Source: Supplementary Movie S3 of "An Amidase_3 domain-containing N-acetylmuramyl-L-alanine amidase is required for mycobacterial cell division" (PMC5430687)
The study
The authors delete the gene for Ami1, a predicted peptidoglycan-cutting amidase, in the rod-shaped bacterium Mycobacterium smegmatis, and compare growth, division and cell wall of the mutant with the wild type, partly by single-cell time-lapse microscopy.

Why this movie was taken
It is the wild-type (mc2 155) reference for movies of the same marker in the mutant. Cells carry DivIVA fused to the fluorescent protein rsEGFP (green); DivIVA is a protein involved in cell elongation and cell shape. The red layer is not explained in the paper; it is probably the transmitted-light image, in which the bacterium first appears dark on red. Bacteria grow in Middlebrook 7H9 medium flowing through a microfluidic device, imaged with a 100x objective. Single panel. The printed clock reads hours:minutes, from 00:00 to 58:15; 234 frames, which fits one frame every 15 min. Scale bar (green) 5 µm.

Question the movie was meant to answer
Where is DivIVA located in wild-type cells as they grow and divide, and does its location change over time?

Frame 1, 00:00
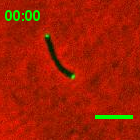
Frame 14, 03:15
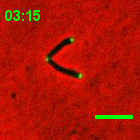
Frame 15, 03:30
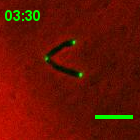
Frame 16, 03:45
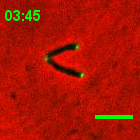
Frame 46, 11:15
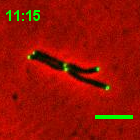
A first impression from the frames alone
Cells fold at division on a bend they already had, and toward its concave side. Seen: the founder is bowed at 00:00, before any mid-cell DivIVA. A faint focus appears near the bend by 01:30, and the V then closes toward the concave side. The distal half of the shorter daughter is bowed near its middle at 09:45-13:15. A mark appears there by 14:45, and the long-lived V opens in the same direction. The outermost lower-right cell is bowed at 18:15-19:45, and its kink sharpens the same way by 24:30. Inference: fold direction, and perhaps septum position, may be set by earlier curvature, with the wall failing first on the convex side. This would make V-snapping predictable rather than random in direction. Three cases only, chosen by eye, and mid-cell and bend coincide in each.

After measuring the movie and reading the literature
Bowed mycobacteria often fold inward, not always
Three bowed bacteria jack-knifed at division toward the inside of their bow, but the two other readable cells in the same movie kinked, more weakly, against their overall bow, so five cells cannot show that earlier bending decides the direction.

Not tested: cause, which wall side opens, and the effect of flow or attachment. The extra time-lapse figures in the supplement (S6, S7) were not viewed and no calls remain.

Mycobacteria grow at their tips, build a cross-wall near the middle, and often part by snapping into a V. The reader proposed that an earlier bend decides which way the V closes, and perhaps where the wall forms. I traced cells and measured the signed turn at the septum before and after folding.

The three named cases are real in direction. The founder, bowed from the first frame, jumped from about 11-15 to 43-45 degrees between 02:00 and 02:15. The shorter daughter jumped from 32-35 to 63 degrees by 14:45. The lower-right cell went from -7 to -23 degrees at 19:30, earlier than the reader noted. Each fold fell on the DivIVA focus, about 45-60 min after it was clear.

The other two readable cells disagree with their whole-cell bow. The longer daughter (+7 to +13 degrees between halves) kinked to -10 degrees; the S-shaped upper-right cell kinked to 24 degrees against its bow and relaxed to 3. Both had been nearly straight at the septum, so they test a local rule poorly. The score is 3 of 5, with the three chosen by eye.

Bend and septum coincide less well than stated. The sharpest bend was more than 1 µm away in the founder and longer daughter, at the septum in the shorter daughter, and first near, then 1.8-2.7 µm away, in the lower-right cell. The septum need not lie at the sharpest bend; a weaker influence remains possible.

In the wild-type FtsZ movie a bowed cell separated without a V, its overall bow staying at 22-23 degrees, though turn at its middle rose from 7 to 14 degrees on the bow's side, against my reading. In the plain wild-type movie one kink deepened steadily from 7 to 83 degrees, perhaps already opening at the start, while another bend that later divided did not change. By whole-cell bow that is 4 of 6 overall, chance 0.34.

The source paper shows the founder's bow and V in Figure 3 but discusses DivIVA. Fast V-snapping at an asymmetric hinge, and straight separation when rotation is resisted, are known in M. smegmatis (PMC4999543). The economical reading is ordinary V-snapping; whether local bending biases its side cannot be told from five cells.

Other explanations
(1) Local turn at the septum biases fold side: about 20%. For: A, B, D (3 of 3 with a clear turn before the focus). Against: those three were picked by eye; C, small, goes the other way; K2 and S6L show bends without a V. Convex-side wall failure is a further step with no evidence here (0.13 µm per pixel).
(2) Chance, part of the best explanation: counting by whole-cell bow, 4 of 6 agree (A, B, D, K1 against C, E), one-sided chance 0.34; leaving out E as ambiguous, 4 of 5, chance 0.19. The cells are related and in contact, so neither figure is strict.
(3) Neighbours, flow or attachment, part of the best explanation: B and C lie together and pivot apart; contact cannot explain the isolated founder.
(4) Earlier bend is an already opening hinge, part of the best explanation: unlikely for A (even bow, steady turn, no clear focus before frame 7), possible for B, likely for K1.
(5) Artefact, under 5%: the folds of A, B and D are visible without tracing. C's small kink is less secure.

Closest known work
PMC4999543 (mBio 2016; opened at keyword passages), nearest. Same: M. smegmatis V-snaps in about 10 ms at an asymmetric hinge, also separates 'straight', with confinement or adhesion favouring straight. Different: the passages read do not relate fold side to earlier bow. Left as new: only the unproven side-versus-bow comparison in five cells. PMC3438161 (2012; opened at keyword passages): accurate septum placement (abstract) and V-snapping mentioned; nothing on fold side in those passages. PMC6978421: listing only, not opened. A reported link between division sites and surface wave troughs is recalled from memory; the search did not return it.

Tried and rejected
Automatic pole-to-pole tracing of crowded cells: strayed for most of C, late D and early E; replaced in checks. Outline tracing of the left-hand pair: not separable from crowding. Folder other5 seen on disk: refused. Searches worded on hinge and furrow: nothing relevant. Dropped on re-check: the strong statement that bend does not choose the septum site (D's early frames coincide), and K1 as a clean agreeing case.

